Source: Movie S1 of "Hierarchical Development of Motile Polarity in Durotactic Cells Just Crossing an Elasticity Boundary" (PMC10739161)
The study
The authors culture mouse NIH/3T3 fibroblasts on photocured styrenated-gelatin gels of controlled stiffness, either uniform or patterned with a stiff square on a softer base. They follow cell shape, migration and focal adhesions to study how cells respond to a change in substrate stiffness.

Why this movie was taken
The text cites Movies M1-M4 for cells on uniform gels of different elasticities, and M5 for a cell at a soft/stiff boundary. By file order and caption this is M1, so a uniform control gel. Its exact stiffness is not stated; uniform gels used in the paper's experiments include 25, 35, 40, 150, 250 and 300 kPa. The cells stably express Venus-paxillin (paxillin, a focal adhesion scaffolding protein, fused to a yellow fluorescent protein), shown here in greyscale. Single panel, 12 frames; the printed clock runs from 0 to 44 min, about 4 min per frame if evenly spaced. No scale bar is visible in the frames seen.

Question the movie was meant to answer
How do the outline and position of a cell on a gel of uniform stiffness behave over less than an hour?

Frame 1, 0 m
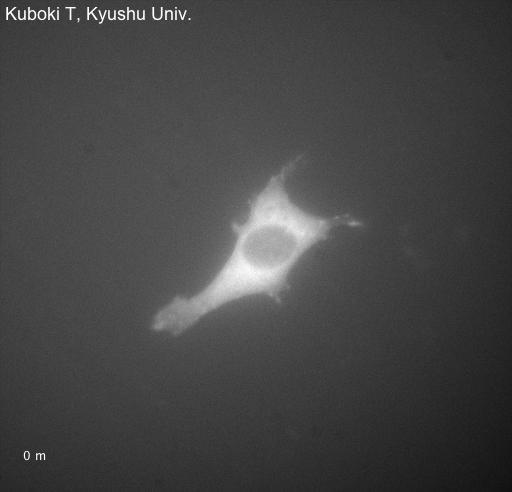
A single NIH/3T3 fibroblast is holding itself stretched between a few anchorage points on a gel whose stiffness should be the same in every direction. Fibroblasts move by pushing out actin-rich protrusions and gripping the substrate through integrins. Scaffold proteins such as paxillin gather on those integrins and help couple them to actin, and myosin II then pulls against the grip. In other work, firmer substrates resist that pull and generally let adhesions enlarge, while softer ones favour small, short-lived contacts. With no stiffness boundary to steer it, this cell shows what its outline and position do on their own within an hour.

At the start the cell is already polarised in shape: one long process ends in a broad, ragged pad, and two narrower processes taper from the opposite side of the nucleus. The edges between them curve inward, as expected of a contractile cell pinned at its corners. Most Venus-paxillin appears as a diffuse cytoplasmic pool, brightest around the nucleus, where the cell is probably thickest, and dimmer over the nucleus itself. Thickness glare could hide adhesions beneath the body. The clearest candidate adhesions are compact spots along and at the tip of one narrow process, with fainter patches at the pad's edge. The pad may be a leading edge, but one frame cannot show direction.

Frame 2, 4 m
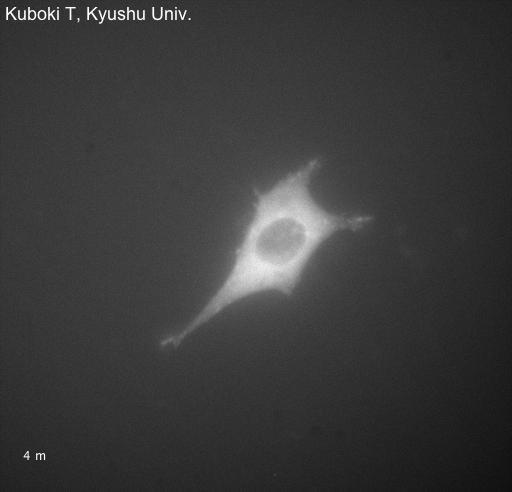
The fibroblast is turning its broad pad into a tail while its body moves toward the two narrower processes. In four minutes the pad and its stalk have narrowed to a thin strand ending in a small forked tip, and the nucleus has advanced about a quarter of its own width away from it. Stage drift does not explain this: most faint marks on the gel shift by only a few hundredths of a nuclear width, and the two just beyond the side process move up to a tenth of one toward the cell, against its advance. The pad now looks less like a leading edge than I suggested, though one interval cannot settle the direction of travel.

The strand has not shortened, so its tip probably still grips the gel. The tip lies slightly to one side of the old pad, so its contacts may have slid or been replaced. Probably the pad's lamella lost its actin-driven support and myosin II drew its edges in. Opposite, the side process now carries Venus-paxillin in a broader patch near its tip, and the other ends in a blunter, brighter tip, consistent with contacts remodelling there.

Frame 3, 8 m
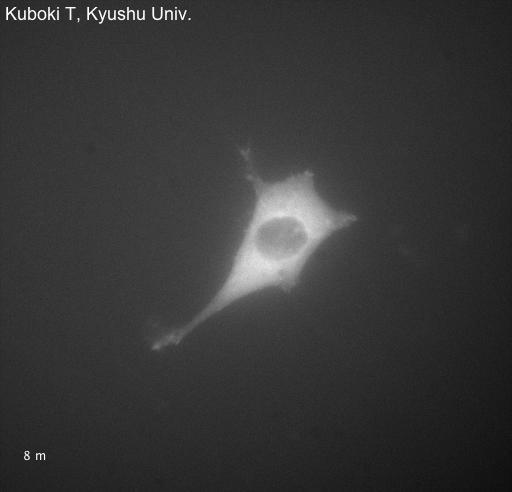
The fibroblast is testing a new direction while giving up ground on the side it seemed to be heading for. From the flank beside the upper narrow process, where only a short spike stood before, it has sent out a thin, branched process almost one nuclear width long. Actin polymerisation probably drives this; Venus-paxillin spots along it and at its fork could be young adhesions, though paxillin in its cytoplasm would look similar.

Both earlier narrow processes have shortened into blunt corners, and the side process has lost its outer Venus-paxillin streak. Yet the side process has probably not let go: since 0 min the nearest mark on the gel beyond it has crept about a sixth of a nuclear width toward the cell, and the next about half as far. Contacts there are probably still loaded by myosin II and dragging the soft gel inward as the process shortens. The nucleus has barely advanced, so the forward movement has stalled.

The opposite strand has lengthened slightly and its tip has thickened, which weakens my reading of it as a simple tail. Protrusions are competing, and with uniform stiffness none has yet clearly won.

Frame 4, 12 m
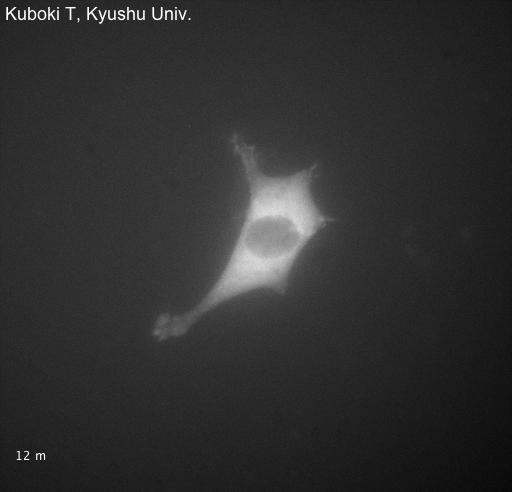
The fibroblast loses its grip at the side process, and the gel itself recoils. That process has pulled back by about half a nuclear width, leaving a short, thin whisker that is probably a retraction fibre still stuck to the gel. The faint gel marks just beyond it spring away from the cell, the nearest by nearly a quarter of a nuclear width, the next by about half that and a farther one by less than a tenth. A shift that fades with distance is what a stretched elastic gel should do when a pulling contact lets go, so this anchor had probably been carrying contractile load; loose debris tugged by the cell is less likely. The nucleus has moved about a sixth of its width away from this corner, reversing part of its earlier advance, probably because tension in the remaining arms was no longer opposed.

The young branched process has lengthened and its base has widened and filled with cytoplasm, so it looks more like an established arm than a passing probe. Venus-paxillin there is still faint and patchy, without clear large adhesions.

The strand's tip has spread back into a lobed pad without reaching farther out, probably through renewed actin-driven protrusion, so that end is not acting as a simple tail. Whether the pad grips more firmly cannot be told from its shape.

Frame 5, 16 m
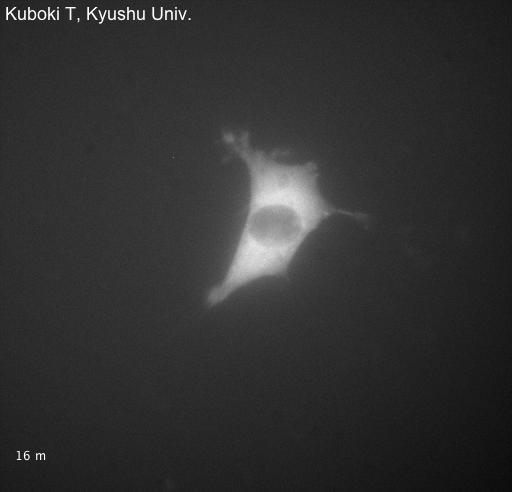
The fibroblast has lost its long rear anchor and is recoiling toward its newer branched arm. Within four minutes the lobed pad's outer contacts have disappeared and the strand has collapsed by slightly more than a nuclear width into a short, blunt tail, leaving only a very faint trace on the gel that may be a retraction fibre. Such a large loss of length suggests the adhesions gave way under myosin II tension, although a fast, steady retraction would look the same at this interval. The nucleus has moved about a fifth of its width away from the tail, as expected once that backward pull is lost. The pad's spreading at 12 min therefore did not give it a lasting hold.

The branched arm has spread at its tip, where Venus-paxillin forms a compact spot that may be a maturing adhesion, and faint, ragged protrusions line the edge beside it. The side whisker has lengthened outward by more than half a nuclear width while its base stayed nearly still, so it is probably an actin-driven re-extension, perhaps along the old retraction fibre.

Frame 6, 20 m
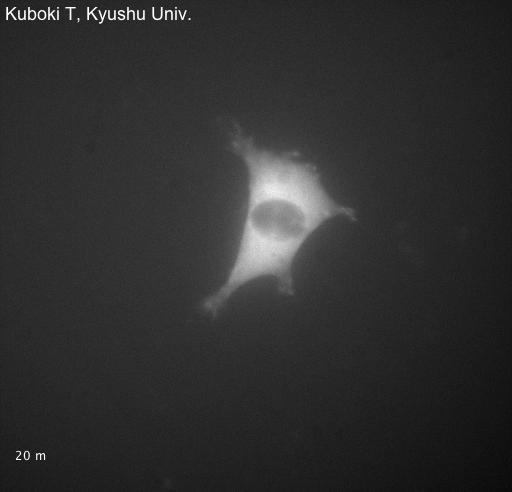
The fibroblast has stopped recoiling and is spreading new contacts around its edge instead of committing to one front. The tail has not shortened further; its blunt end has splayed into a small forked tip slightly farther out, so actin-driven protrusion has probably resumed there. From the nearby corner, the cell has pushed out a new stubby process about a third of a nuclear width long. Its faint Venus-paxillin could mark young adhesions or simply cytoplasm.

The side whisker's tip has drawn back while its base has filled outward, making a shorter, thicker, forked arm. The branched arm has lost the compact Venus-paxillin spot I thought might be maturing, leaving dimmer patches nearer its base and a faint wisp beyond. That contact probably disassembled or slid inward, so it was short-lived.

The nucleus has still edged about an eighth of its width away from the tail, perhaps because remaining tension is rebalancing among these contacts.

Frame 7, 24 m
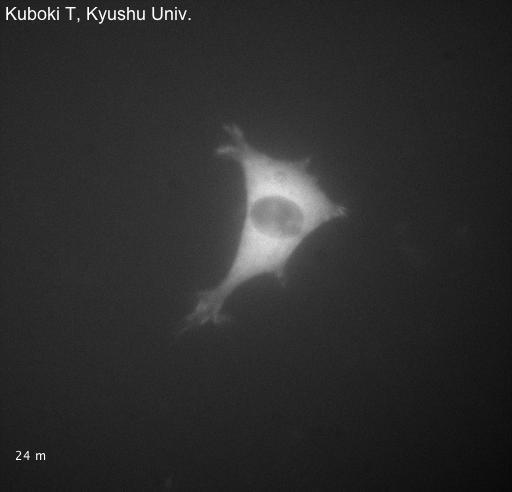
The fibroblast is putting its protrusive effort into two arms and withdrawing the others. The former tail has spread again, its forked tip becoming a ragged fan with thin spikes that reach about half a nuclear width farther out. Such renewed spreading is probably actin-driven, and the brighter Venus-paxillin patches within the fan may be new adhesions, though ruffles or folds could look similar. The branched arm has split into two distinct fingers, and the one pointing away from the cell body carries a bright Venus-paxillin streak, a better candidate adhesion than the faint wisp before it.

The stubby process has shrunk to a thin spike within four minutes, so its contacts were too weak or short-lived to hold. The side arm has also drawn in by about a fifth of a nuclear width, and the spotted flank between it and the branched arm has pulled back, leaving one short spike. The nucleus has barely moved, as expected if the two spreading arms pull in nearly opposing directions.

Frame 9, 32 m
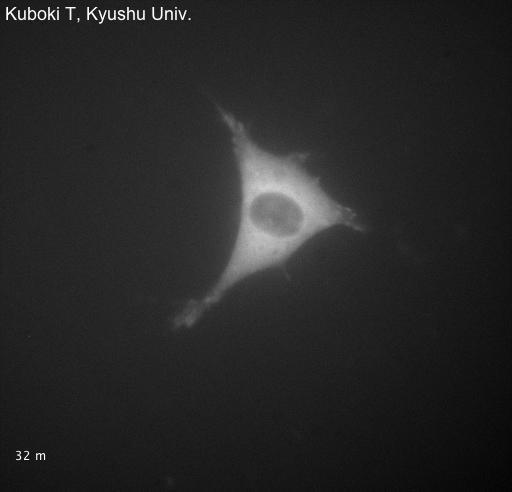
The fibroblast is stretching itself among three arms, so its protrusive effort is no longer limited to two, as I suggested at 24 min. The side arm has re-extended by about half a nuclear width, with Venus-paxillin in small spots and short streaks along its tip. Two of these spots were already in the same places at 28 min, which favours small adhesions fixed to the gel over passing lumps of cytoplasm. The branched arm has resolved into one tapering process whose faint tip reaches most of a nuclear width farther out. Its side finger shrank to a knob by 28 min and is now gone, along with the bright streak I favoured as an adhesion, so that contact did not last in place.

The former tail both grew and started to give way. By 28 min its fan had drawn into a thin, beaded strand with a faint tip well beyond the fan; by 32 min that tip had come back by about a third of a nuclear width, leaving a club on a thin neck. Its outermost contacts therefore probably failed to hold. The stubby process has shrunk to a whisker, probably a retraction fibre.

The nucleus has barely moved and the edges between arms stay concave, as expected if myosin II pulls are roughly balanced: much reshaping, little net travel.

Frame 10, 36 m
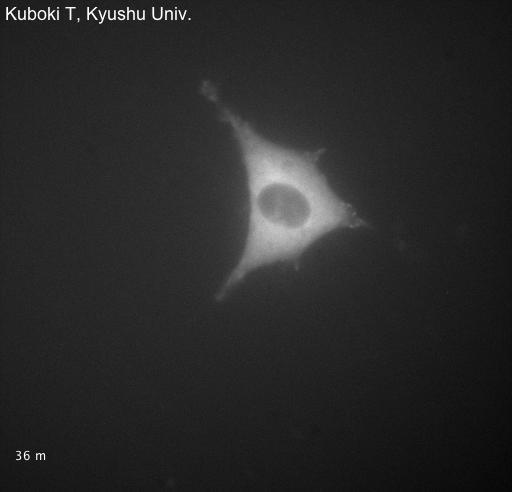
The fibroblast has lost its rear grip a second time and is shifting toward its other two arms, much as it did at 16 min. The former tail's club has gone, and the arm has shortened by nearly a nuclear width to a thin, plain tip. Its outer contacts probably gave way under myosin II tension, so the balance of pulls I inferred at 32 min was short-lived. The nucleus has moved about a fifth of its width away from the tail, as expected when that pull drops.

The branched arm kept its reach, and its faint tip has filled into a small knob on a thin neck. Actin-driven spreading probably built it; the brighter Venus-paxillin there could be new adhesions or simply more cytoplasm. The side arm has held, and its sharpest Venus-paxillin spots have stayed in place on the gel since 32 min, as small, working adhesions should. The gel supports this: the two marks beyond this arm have been drawn toward the cell by about a fifth of a nuclear width since their recoil at 12 min, so the arm is probably pulling on a real anchor again. Repeated rear release now favours net movement away from the tail, though earlier reversals urge caution.

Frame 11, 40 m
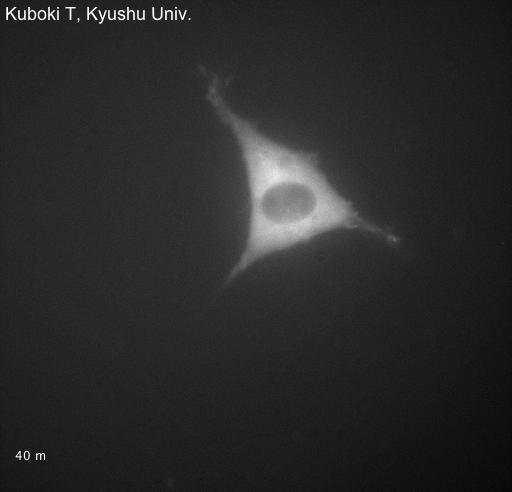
The fibroblast continues to give up its tail while it sends the side arm out to find new grip. The tail's visible end has withdrawn by a further third to half of a nuclear width, leaving a very faint thread on the gel, probably a retraction fibre. The side arm has become a slender process reaching about half a nuclear width farther, with a bright Venus-paxillin spot at its tip that is a good candidate for a young adhesion. Actin polymerisation probably drove this. The arm has grown up to the faint gel marks that have lain in its path since 0 min, but the tip spot is several times brighter than they were, so it is mainly the cell's own paxillin. Behind it, small spots at the arm's base remain where they were at 32 and 36 min, so the new process advances from contacts that have lasted at least eight minutes.

The branched arm's knob has split into two faint wisps reaching slightly farther, so that tip was still exploring rather than settling into a stable anchor. The small flank spikes have been largely absorbed. The nucleus has moved only about a tenth of its width away from the tail, but it has turned by roughly 35° without clearly changing shape, probably as tension is redistributed among the arms. This supports a slow bias away from the tail.

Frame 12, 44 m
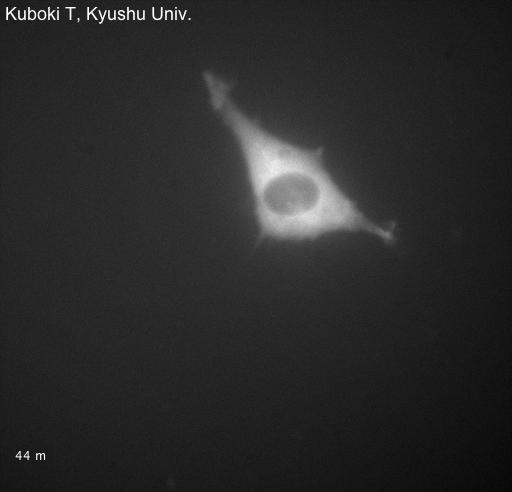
The fibroblast has now pulled in almost its whole tail and hangs between its two remaining arms. The tail's visible end has withdrawn by about four-fifths of a nuclear width, leaving a short whisker, and the rear edge beside it has changed from concave to blunt and slightly bulging. That edge was probably held taut between anchored corners and slackened when the tail's last contacts gave way. The nucleus has followed by about a sixth of its width.

The branched arm's faint wisps have been replaced by a broader, filled tip with a diffuse Venus-paxillin patch, so it may be gaining hold. The side arm has thickened and forked. Its bright tip spot is as strong as at 40 min but lies about a sixth of a nuclear width closer to the cell, so the contact was either replaced or dragged inward. Dragging is plausible, because the remaining visible gel mark beyond this arm has also crept about a tenth of a nuclear width toward the cell since 36 min. The older spots at the arm's base have faded into the thickening cytoplasm.

Over 44 minutes, the cell's arms repeatedly extended and collapsed, yet its nucleus moved only about one width overall, away from the original pad and veering toward the branched arm. With no stiffness cue, this looks like competing protrusions with a slow, self-generated drift, though one cell cannot show that it is typical.

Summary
This NIH/3T3 fibroblast moves by letting several arms compete: each extends, probably by actin polymerisation, grips and pulls the gel, and is then reinforced or lost, probably under myosin II tension. At 0 min the cell was stretched from a broad pad to two narrower processes. By 12 min it had grown a branched arm while the side process let go and the gel beyond it sprang back. The pad narrowed at 4 min and re-spread by 12 min; by 16 min it had collapsed into a short tail, and the nucleus moved away from it. The tail re-spread at 24 min and reached farthest at 28 min, but it was drawing back by 32 min, lost its club by 36 min and was almost gone by 44 min, again with the nucleus moving away. The branched and side arms then carried the cell, so its long axis had turned by roughly a right angle. Venus-paxillin stayed mostly diffuse. Most spots at arm tips were gone by the next frame, but a few small ones on the side arm stayed in place from 28 or 32 to 40 min.

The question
The outline changed strongly and repeatedly, while the position changed slowly. The nucleus ended about one nuclear width from where it began, mostly away from the original pad but veering about 35° toward the branched arm. Marks away from the pulling arms shifted by only about a tenth of that width, so stage drift does not explain it. Frames at 0, 12, 20, 36 and 44 min show this. The movement came in steps of about a fifth to a quarter of a nuclear width (0-4, 12-16, 32-36 and 40-44 min) and one step back (8-12 min). The movie answers the question clearly for this cell, but only partly in general: it follows one cell for 44 minutes, with unstated stiffness and no scale bar. It cannot tell a persistent walk from a random one, or by itself show how stiffness matters.

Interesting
First, three of the larger nuclear steps accompanied tail withdrawal, but the step at 0-4 min was just as large while the tail tip stayed out. Tail release may help travel without being required for it. I am confident of the timing, less of the cause. Faster imaging, or laser-cutting the tail, would test whether release precedes nuclear movement.

Second, the gel reports the cell's pull. Faint marks beyond the side arm crept toward the cell until 8 min, sprang back by up to a quarter of a nuclear width when that process retracted at 12 min, and were drawn in again as it re-extended. The recoil faded with distance, as in an elastic sheet. My confidence is good for the movement and moderate for traction as its cause, because there are only a few marks and they could be tethered debris. Beads in the gel would give proper traction maps.

Third, the adhesions are small here. The cells in Movies S2-S4 of the same study show many bright Venus-paxillin streaks, even beneath the body, in similar-looking images, so glare alone is unlikely to hide such streaks in this cell. A softer gel would fit, since NIH/3T3 adhesions are larger on stiffer gels (PMC8637444), but focus, expression and cell-to-cell variation remain possible. Comparing many cells on gels of stated stiffness, with confocal imaging of the basal plane, could decide.

